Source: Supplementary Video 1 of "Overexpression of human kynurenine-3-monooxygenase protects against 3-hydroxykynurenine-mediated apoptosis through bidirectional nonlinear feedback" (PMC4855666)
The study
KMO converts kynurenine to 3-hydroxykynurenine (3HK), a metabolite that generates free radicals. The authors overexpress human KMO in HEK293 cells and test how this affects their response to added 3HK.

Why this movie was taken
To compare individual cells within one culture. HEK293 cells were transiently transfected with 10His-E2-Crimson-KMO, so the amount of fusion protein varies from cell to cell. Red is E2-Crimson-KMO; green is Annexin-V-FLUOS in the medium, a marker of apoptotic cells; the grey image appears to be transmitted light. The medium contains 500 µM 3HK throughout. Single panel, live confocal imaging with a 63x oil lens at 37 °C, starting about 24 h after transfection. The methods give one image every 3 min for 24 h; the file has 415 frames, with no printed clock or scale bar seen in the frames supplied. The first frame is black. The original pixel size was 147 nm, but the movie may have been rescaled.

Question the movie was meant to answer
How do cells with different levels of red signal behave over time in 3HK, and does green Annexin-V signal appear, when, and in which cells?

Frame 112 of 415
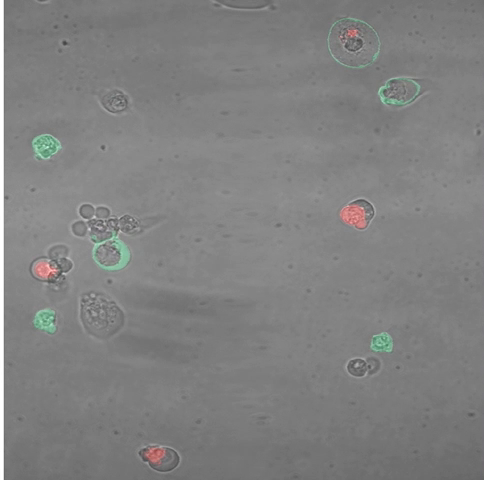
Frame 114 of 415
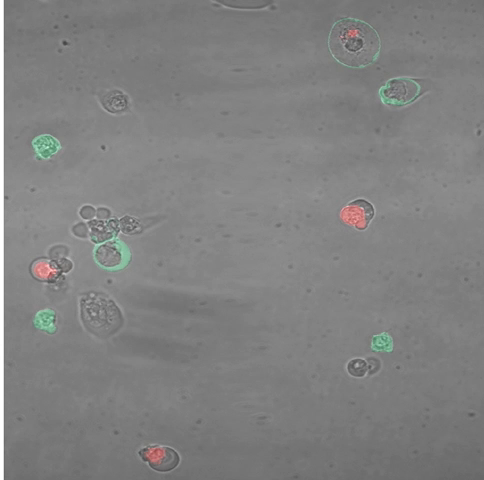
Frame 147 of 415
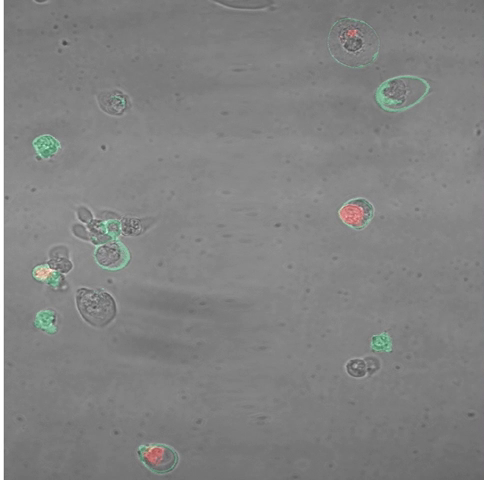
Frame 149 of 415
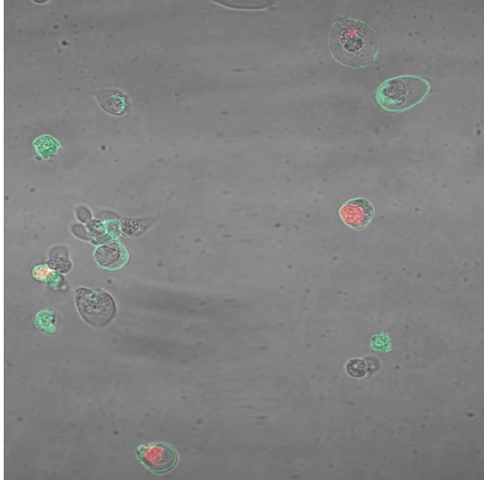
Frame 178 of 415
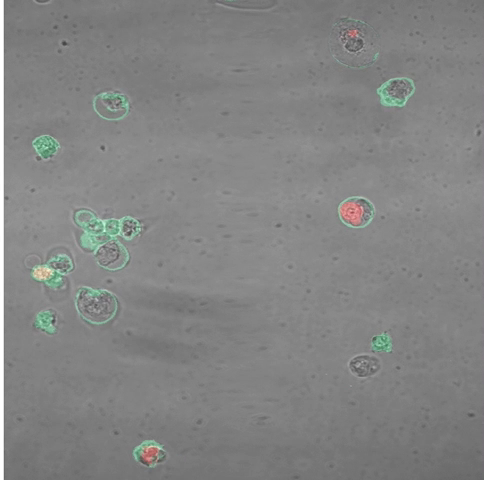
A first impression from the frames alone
Three separated KMO-positive cells begin to bind Annexin-V almost together despite different KMO levels. Frames show that all three clearly KMO-positive cells that began unlabelled gain faint Annexin-V at about frames 126-128. They do not touch one another and differ in KMO signal. KMO-negative cells start across a much wider span, about frames 44 to 222. A dose-dependent protective effect would predict staggered onsets. Inference: any KMO effect may saturate at modest expression, a shared resource or oxidant threshold may be reached, or detection may have improved across the field. The faint trace on the vacuolated KMO-negative cell at about frame 131 favours the last explanation.

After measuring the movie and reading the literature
Three KMO cells start Annexin labelling nearly together
In one movie, three of the four clearly KMO-carrying cells begin to show the Annexin death marker within about two to four frames of each other, but the fourth was already labelled at the start, and three cells cannot tell a KMO effect from chance.

What cannot be tested comes first: there is one field, no second movie, no tag-only or inactive KMO, and the red display looks clipped. Any statement about KMO as the cause is therefore untested.

Annexin V marks cells that have exposed phosphatidylserine, an early sign of apoptosis. Three of the four clearly red cells begin unlabelled, and all three turn Annexin-positive close together: frames 125, 125 and 127 at a low threshold, 127, 127 and 131 when more area is required. Enlarged frames agree. The fourth red cell is already ringed at frame 2. Eight non-red regions start between 45 and 224.

I first took the coincidence for an effect of the display floor. A wider test did not bear that out. Onsets fall within six frames in 13 of 18 settings, and half of the first rise comes at 144, 135 and 136. At the highest thresholds the right cell lags by 30-50 frames, and the initial slopes differ almost threefold. Half of the much later maximum (145, 196, 180) reflects second steps in labelling.

A field-wide improvement in detection, the first reader's preferred reading, is unlikely. Already green cells stayed level or dimmed, green background stayed at zero, and position and texture did not jump. The vacuolated cell's trace is a fading speck. Keyframes and black frames fall elsewhere.

A saturating KMO effect is possible but weak. Red is at the same ceiling in all three cells, so they cannot be ranked by dose; similar true doses would do as well. Four of eight non-red regions outlast all three, which also sits badly with simple protection. A shared oxidant trigger should have caught those cells too.

Chance is my best account, held at about 60%. Against it, this trio is the tightest of 165 possible trios in most settings (p=0.006, uncorrected). For it, some trio among twelve evenly spread onsets falls within two frames 8.7% of the time and within six frames 41%, the already labelled red cell is left out, and the cells had unlike histories: the lower one blebbed from about frame 8 and rounded again, the left one deformed at about 46-62.

The source paper prints these cells in Figure 4: none evidently green at 6 h, right and lower rimmed at 8 h, left clearly labelled by 10 h. It does not comment on synchrony in the passages read. Related studies show that shared internal state or ancestry can align death times, which is untested here.

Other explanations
1. Saturating KMO protection (common time for expressers, wide for others). For: 3 red cells within 2-4 frames against 8 non-red regions over about 180. Against: 1 of 4 red cells was positive from frame 2; 4 of 8 non-red regions outlast the three; red is at the display ceiling, so dose is unknown. About 12%.

2. Similar true KMO dose in the three cells, hence similar timing without saturation. Local red is nearly equal. Cannot be separated from rival 1 here. About 12%.

3. Shared medium trigger (oxidant threshold, Annexin or calcium change). For: separated cells start together; the spindle cell gains green again from about 128-129 (hinge). Against: four unlabelled non-red regions did not start lasting label until 147-224. About 8%.

4. Field-wide improvement in detection (first reader's favourite). Against: labelled cells did not brighten, background stayed zero, no focus or position step. Evidence that could favour it: one group cell's crescent shrinks at 126 to 127 and the vacuolated cell gains a speck at 126; but the grey image jumps only in that group (4.62 against 1.6-2.8 elsewhere) and the speck fades. About 5%.

5. Codec or splice artefact. Against: onset is not at a keyframe (121, 151) or black frame (113, 148), and the signal persists. About 3%.

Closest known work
Nearest: PMC4855666 (source, opened in passages and figures): same three cells in Figure 4, claimed as dose-proportionate protection. Left as new: only the frame-level statement that three of four clearly red cells start within 2-4 frames while 8 non-red regions spread over about 180.

PMC5785974 (opened in passages): HeLa with TRAIL; times to death vary, sisters similar, mitochondrial content matters. Same: time-lapse of single-cell death timing, shared state can align deaths. Differs: trigger, hundreds of cells, no KMO.

PMC6303304 (opened in passages): leukaemia cells with vincristine; sister times-to-death correlated. Differs: lineage known, no KMO.

PMC11947162 (abstract only): ferroptosis spreading through adjacent membranes; differs because these three cells do not touch one another.

Searches returned no report of synchronous Annexin onset in KMO-expressing cells.

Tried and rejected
Display-floor explanation (my first reading): weakened by my own test, since the onsets stay within 6 frames in 13 of 18 settings and first-phase half rise is 144/135/136. Gain step and focus or stage jump: rejected. Codec keyframes: present, not at onset. Rank test of the three red against 9 non-red onsets: mean 125.7 against median 112, P=0.85, or P=0.70 with the pre-labelled cell at frame 2; too few to show or exclude a delay. Matching Figure 4 hours to frames: unreliable. Dose ordering by red: unusable, red at display ceiling.

